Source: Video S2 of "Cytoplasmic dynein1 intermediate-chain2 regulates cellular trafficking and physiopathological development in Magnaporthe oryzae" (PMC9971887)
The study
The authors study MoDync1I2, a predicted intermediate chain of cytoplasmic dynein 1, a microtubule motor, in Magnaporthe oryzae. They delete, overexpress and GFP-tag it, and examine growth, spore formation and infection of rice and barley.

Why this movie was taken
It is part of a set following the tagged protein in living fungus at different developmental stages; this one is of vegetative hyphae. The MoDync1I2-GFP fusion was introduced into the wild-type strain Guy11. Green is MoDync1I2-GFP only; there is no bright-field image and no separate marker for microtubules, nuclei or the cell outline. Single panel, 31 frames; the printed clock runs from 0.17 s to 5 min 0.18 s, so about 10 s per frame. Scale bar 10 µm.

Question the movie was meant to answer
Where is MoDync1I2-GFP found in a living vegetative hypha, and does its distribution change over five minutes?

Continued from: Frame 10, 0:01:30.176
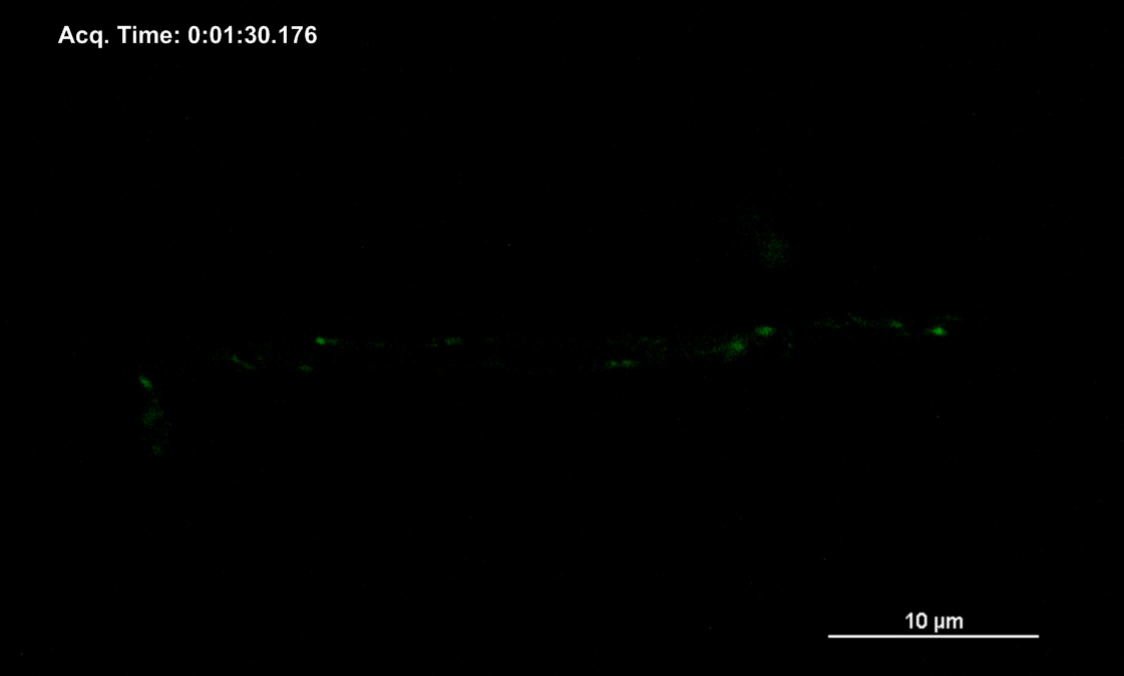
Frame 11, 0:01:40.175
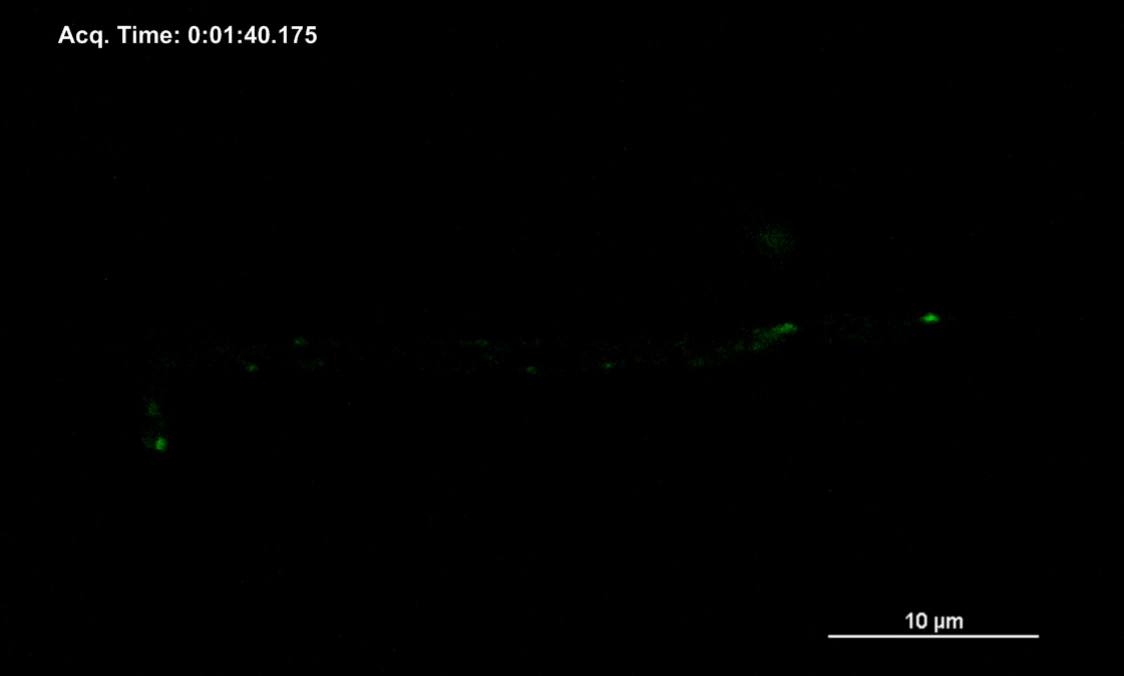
MoDync1I2-GFP turns over at the hyphal tip again, with one comet lost as a follower probably takes its place. The tip patch has vanished and a brighter, compact one lies slightly farther back, on the other side of the hypha. The small patch already on that side would need to advance about 1.6 µm (0.16 µm/s) to reach it, a typical comet pace; a sideways shift of the old comet is less likely but possible.

The two adjacent mid-cell comets each moved about 1 µm tipward, slower than before, and now form one streak about 2 µm long, as if they share a bundle with protein spread along its lattice. The opposite-side patch shrank to a spot about 0.6 µm rearward, so its microtubule may be shortening, or it may point rearward. The septum-bound comet kept its pace, about 1 µm in 10 s.

The side-branch tip is bright again. Patches inside the branch need only have advanced 1.2–1.4 µm each (0.12–0.14 µm/s), one following the other from the neck, to give the present pair. That matches comet pace elsewhere and favours delivery to this second apex over a fixed store.

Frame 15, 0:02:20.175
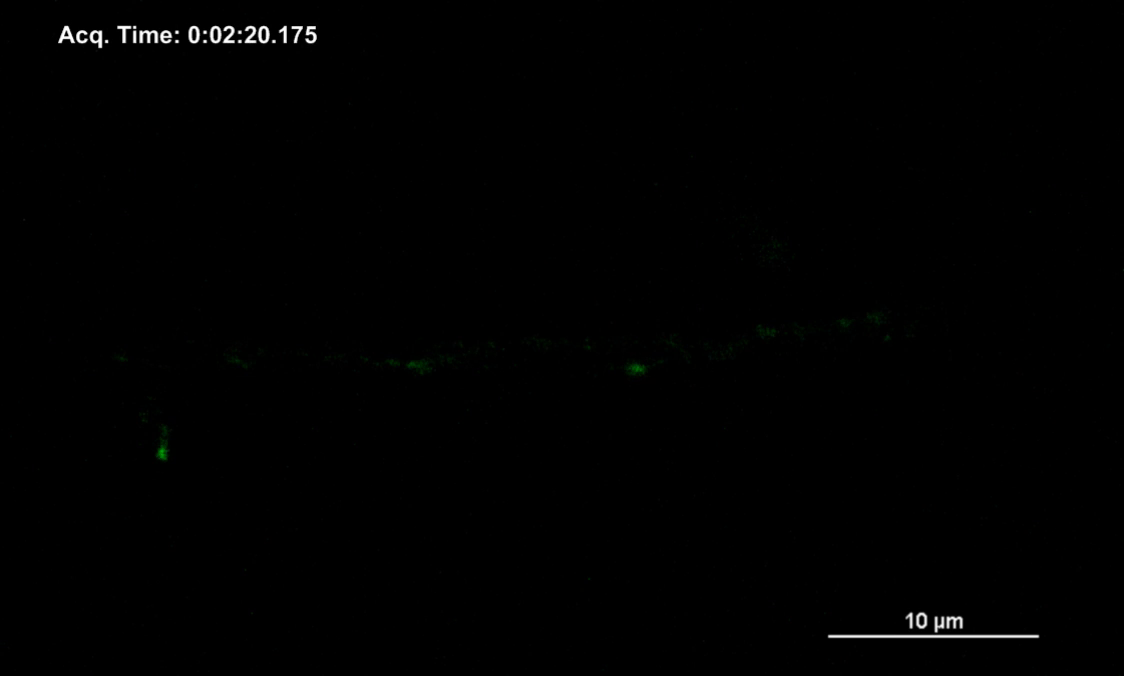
MoDync1I2-GFP completes another arrive, pause and lose cycle at the hyphal tip, as expected if plus ends stop near the apex and then shrink or release dynein. The terminal comet advanced about 0.9 µm, held for roughly 10 s and was gone by 2:10. Its likely successor is the front of the mid-cell streak, which broke into several comets and moved about 4 µm tipward over 40 s. It averaged 0.1 µm/s but ended faint, still short of the vacated position.

Two other patches probably head for the septum, ending brighter and more compact: one covered about 2 µm in 30 s, slowing at the end, and another farther back appeared late and moved at about 0.1 µm/s. Both fit plus ends of opposite polarity. The earlier septum-bound comet moved another 0.6 µm, then was lost about 2 µm short of the septum. The whole hypha dimmed over this interval, so a focus change or bleaching could contribute to these losses.

The side-branch tip stayed bright throughout, its patch fluctuating by only about half a micrometre. There, dynein is held for at least 40 s, longer than at the main tip.

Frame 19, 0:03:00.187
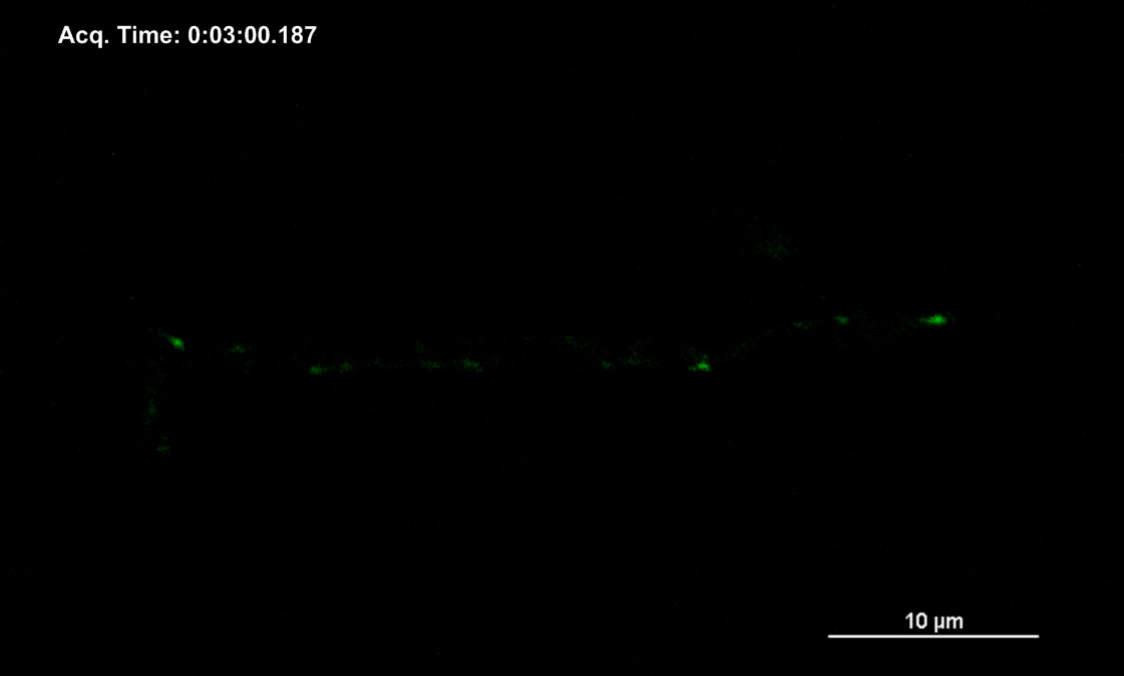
MoDync1I2-GFP refills the hyphal tip with a fresh comet, while a second comet runs steadily toward the septum, the clearest support so far for growing plus ends of mixed polarity. If nearest patches match, the tipward comet stayed faint and almost still until 2:40, then advanced about 2.8 µm in 20 s (0.14 µm/s) and brightened as it reached the tip region. The plus end was probably loading dynein, though focus may add to this. The septum-bound comet covered about 4.6 µm at 0.08–0.15 µm/s, then dimmed.

The mid-cell patch I read as a slowing rearward comet probably came to include two overlapping ends. It became two-lobed at 2:40, then separated into spots about 2.7 and finally 4.6 µm apart; opposing comets passing each other, or two ends growing out from one region, would explain this.

The branch-tip patch dropped to faint specks within 10 s and stayed dim, so this apex also turns over its dynein. A weak comet in the basal compartment reached the branch neck at 2:40 and was lost. By 3:00 a bright, elongated patch lay about 2.8 µm behind the septum, pointing toward it; the septum itself was briefly bright at 2:40.

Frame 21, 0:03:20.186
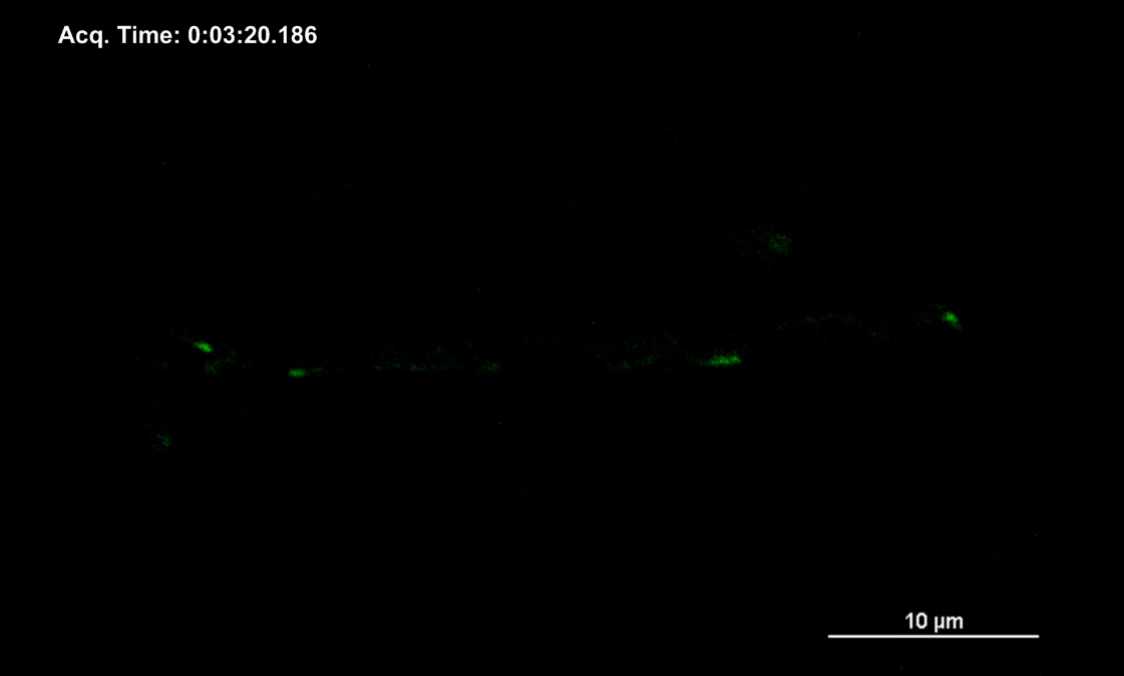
MoDync1I2-GFP is being held at the hyphal tip, where a plus end seems to have almost stopped growing without yet releasing its dynein. The tip comet advanced about 0.6 µm in the first 10 s but only about 0.2 µm in the next, staying bright as it turned oblique about half a micrometre from the apical wall. That fits an end meeting the apical cortex, though capture there cannot be shown without a microtubule marker.

In mid-cell, the bright comet broke into two dim, offset streaks, then reappeared as one bright streak nearly 2 µm long, about 1 µm farther tipward. Two ends may be converging on one bundle; a focus change could explain the dimming. The weaker patches between it and the tip faded.

Two comets now approach the septum from opposite compartments. The one in the tip cell crept about 0.9 µm toward it (under 0.05 µm/s) and brightened. The one in the basal compartment moved about 1.4 µm toward it and lies about 1.5 µm away. Septal spots seen at 3:10 faded, and a weak spot appeared on the basal side, perhaps an end that passed or left the septum.

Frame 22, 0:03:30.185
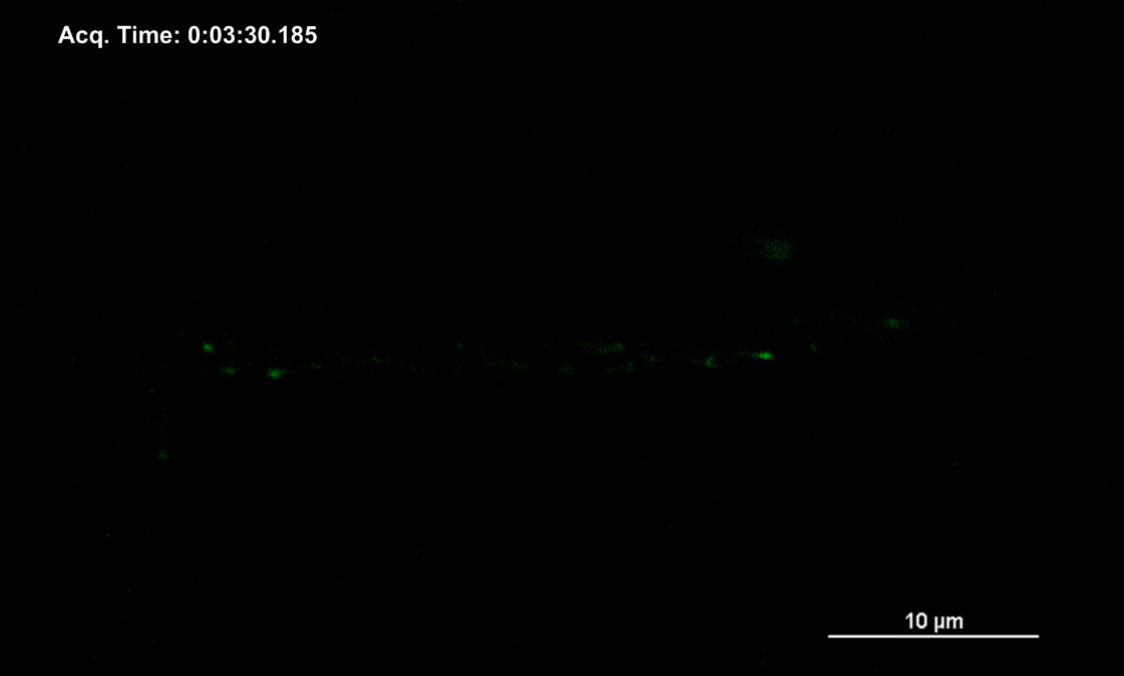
MoDync1I2-GFP is released from the hyphal tip after being held there for at least 10 s, another arrive, pause and lose cycle that argues against a lasting apical cap. The bright tip patch is gone, and a dimmer, broader one lies about 2.7 µm farther back. A shrinking microtubule end may have kept some dynein, or a separate comet may have come up behind; the 10 s gap cannot separate these.

In mid-cell, the long streak resolved into a compact head, whose front advanced about 1.5 µm tipward (0.15 µm/s), and a weaker spot about 2.6 µm behind. The spot sits near the streak's former rear, so two ends may have overlapped there, or protein may have been left on the lattice. A fresh patch on the opposite side again suggests several tracks.

The septum-bound comet in the tip cell sped up to about 0.1 µm/s. The one approaching from the basal compartment shifted only about 0.1 µm and shrank, about 1.4 µm short of the septum, so its microtubule has probably paused. A weak spot marks the septum's other flank. The faint spot in the side branch may have moved about 0.6 µm closer to the branch tip.

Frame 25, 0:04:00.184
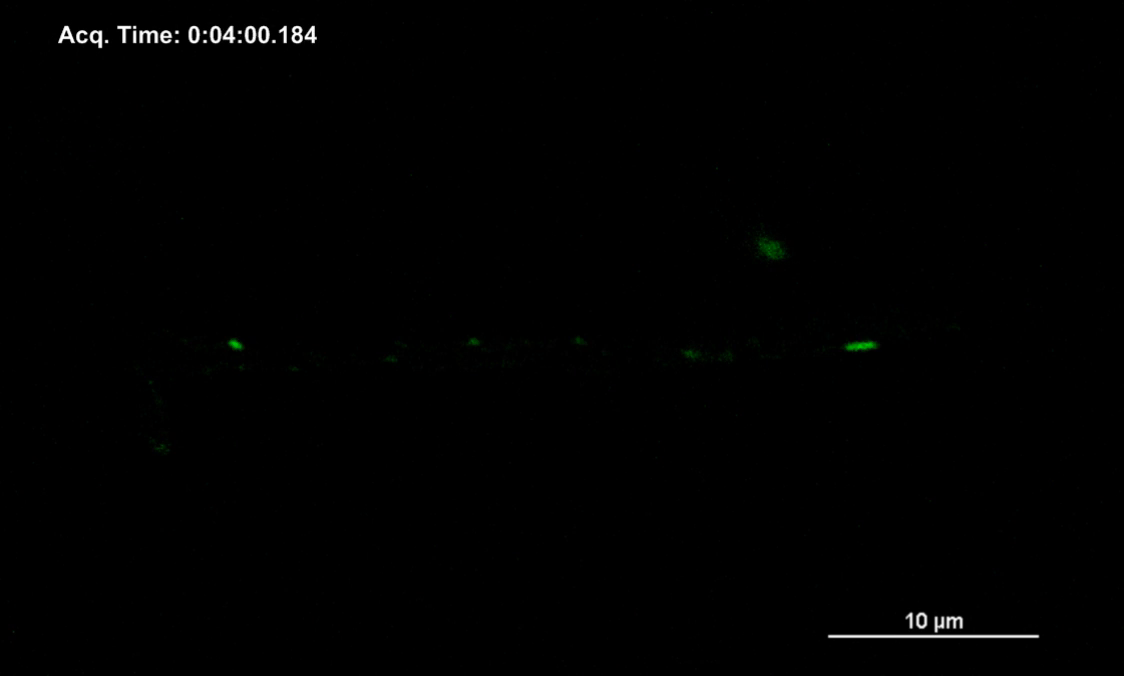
MoDync1I2-GFP is probably loading onto a plus end that resumes growth toward the hyphal tip, while comets from both sides arrive at the septum. If it is the same patch throughout, the bright tipward comet advanced about 4.6 µm in 30 s (mean 0.15 µm/s), slowing to about 0.08 µm/s before reaching 0.25 µm/s, and became a streak about 1.7 µm long. It slowed as it met a small stationary spot and briefly looked forked, so overlap with protein on another microtubule may have added signal; the out-of-focus neighbour also brightened, so focus may contribute. The dim patch ahead was lost within 10 s, leaving the comet still short of the apex.

The comet from the basal compartment resumed, covered about 1.2 µm, reached the septum and stopped there, staying bright. The comet from the tip cell kept about 0.1 µm/s and reached the septum's opposite flank by 3:50, about 1.2 µm across the hypha, where a weaker spot already sat; it nearly vanished within 10 s, probably as its microtubule shrank or released dynein. The septum thus looks like a terminus for plus ends from both compartments, and one stopped end can keep its dynein while its neighbour loses it.

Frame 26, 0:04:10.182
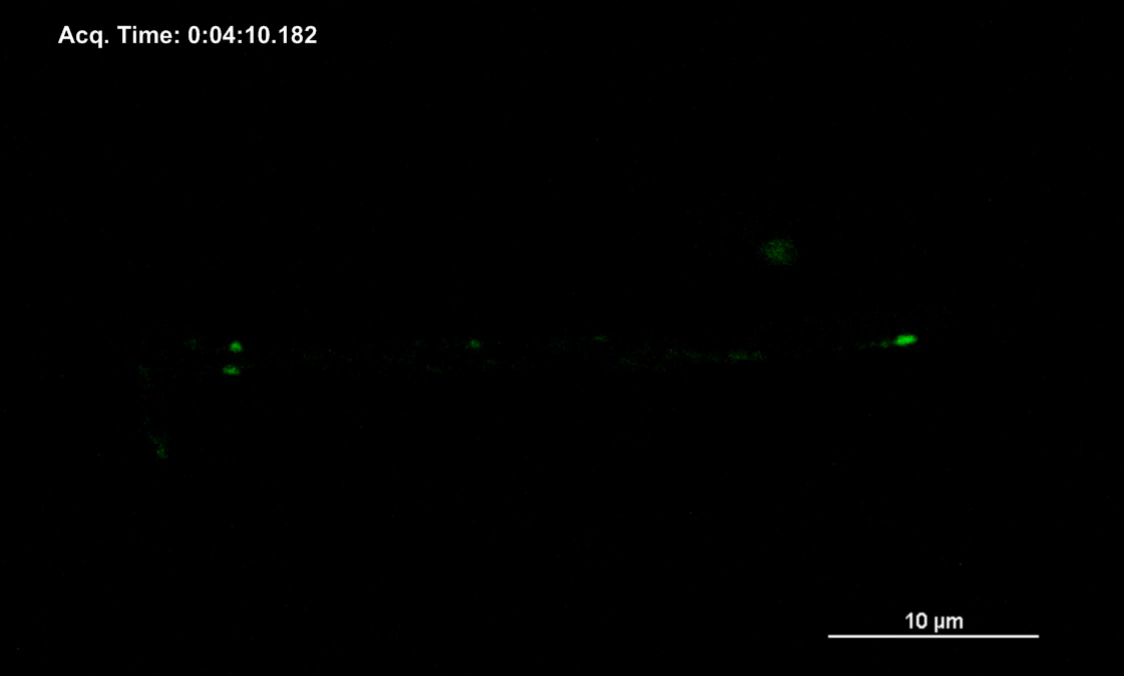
MoDync1I2-GFP stays loaded on a plus end that keeps growing toward the hyphal tip. The front of the bright comet advanced about 1.8 µm (0.18 µm/s), and the streak has become a compact head with a weak, beaded tail reaching back about 2 µm over its former position. Dynein is probably concentrating at the end while some stays on the lattice behind it, though a weak following comet would look similar.

In mid-cell, two dim patches are replaced by one elongated patch 1–2 µm nearer the tip, and a faint spot farther back moved about 1 µm tipward. Another spot barely moved, so plus ends are again growing and pausing independently.

At the septum, the comet that arrived from the basal compartment holds its place and its signal. The opposite flank of the septum is bright again within 0.2–0.5 µm of where the other comet faded. This weakens my reading that the comet from the tip cell had shed its dynein: the end may have dipped out of focus, or a shrunken end may have regrown and reloaded at the same cross-wall.

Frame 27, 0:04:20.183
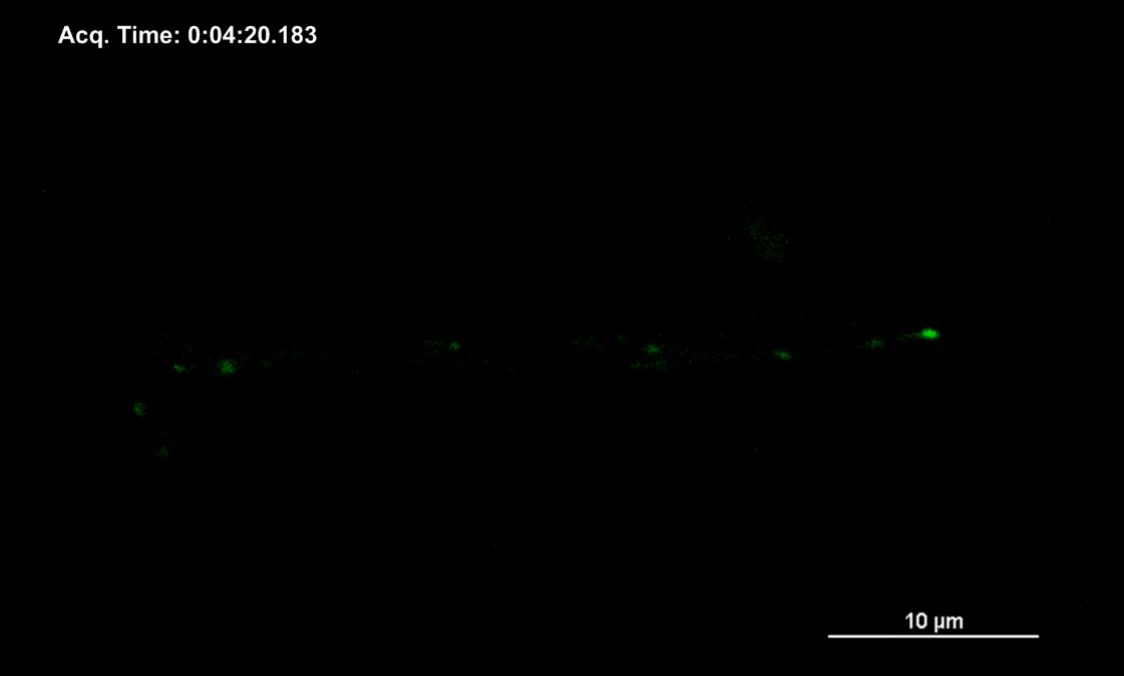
MoDync1I2-GFP keeps arriving at the hyphal tip on a growing plus end, while another comet forms up behind it. The bright tip comet advanced about 1.2 µm (0.12 µm/s, down from 0.18), still compact with a short tail and now about 1.5 µm from the apex. A distinct spot now lies about 2.6 µm behind its head, within its former tail. Its position suits protein left on the lattice, but its brightening also fits a following comet.

The diffuse mid-cell patch tightened and brightened about 1.5–2 µm farther tipward, as if its plus end were loading dynein as it grew. Two offset patches appeared farther back, again suggesting several tracks, although a focus shift may contribute because the neighbouring hypha dimmed.

At the septum, one of the two stopped patches is gone while the one on the opposite flank persists, dimmer and barely moved. Pausing followed by dynein loss is therefore probably not special to the apex. New spots appeared in the basal compartment close to the septum and along the wall of the side branch; these could be fresh comets, but their origins are uncertain.

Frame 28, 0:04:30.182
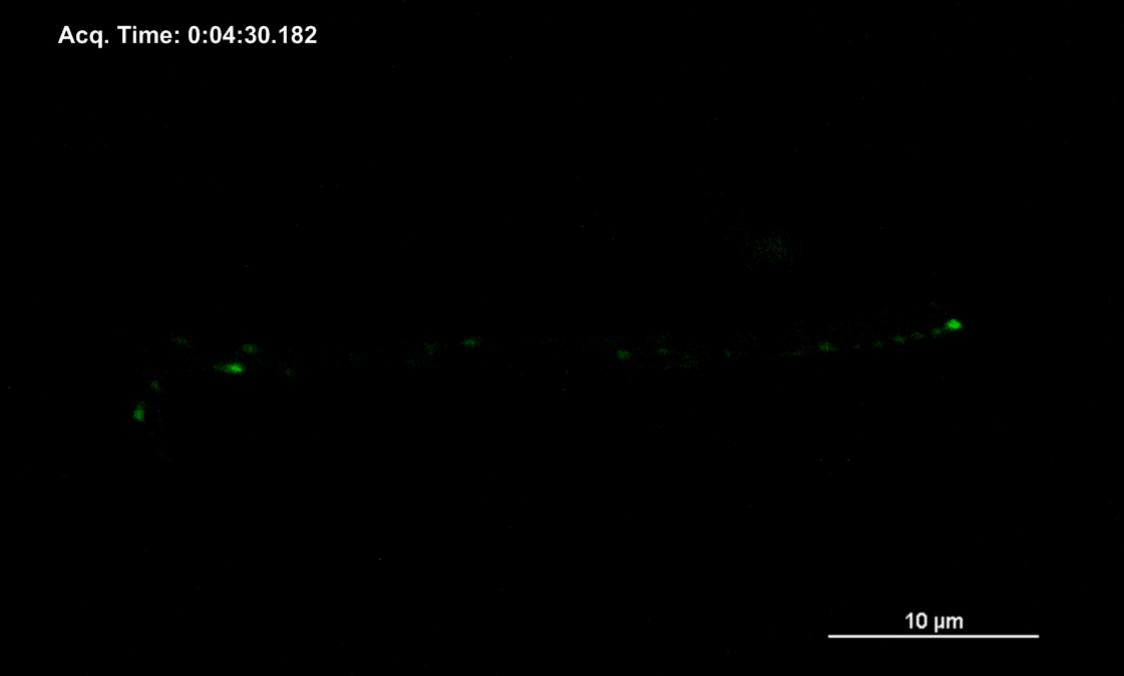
MoDync1I2-GFP has ridden its growing end to the hyphal tip, and some may be moving fast along the same track behind it. The compact comet advanced about 1.2 µm (0.12 µm/s), as before, and now lies within about half a micrometre of the apex. A row of weak beads, about 0.9 µm apart, trails it for some 4–5 µm. A fast-moving particle caught several times during one averaged exposure could leave such regular beads, whether running out from the tip or in toward it; averaging is not stated, so protein left in clumps on the lattice remains possible. The supposed following comet is now indistinguishable from these beads, which weakens that reading.

The next comet probably moved about 2 µm tipward (0.2 µm/s), and another nearer the septum about 0.8 µm.

The remaining patch at the septum brightened about twofold and lengthened along the hypha, so the cross-wall can apparently reload, though focus could contribute. In the side branch, the patch along the wall brightened almost in place while the faint spot at the branch tip was lost, and a weak spot appeared at the branch neck.

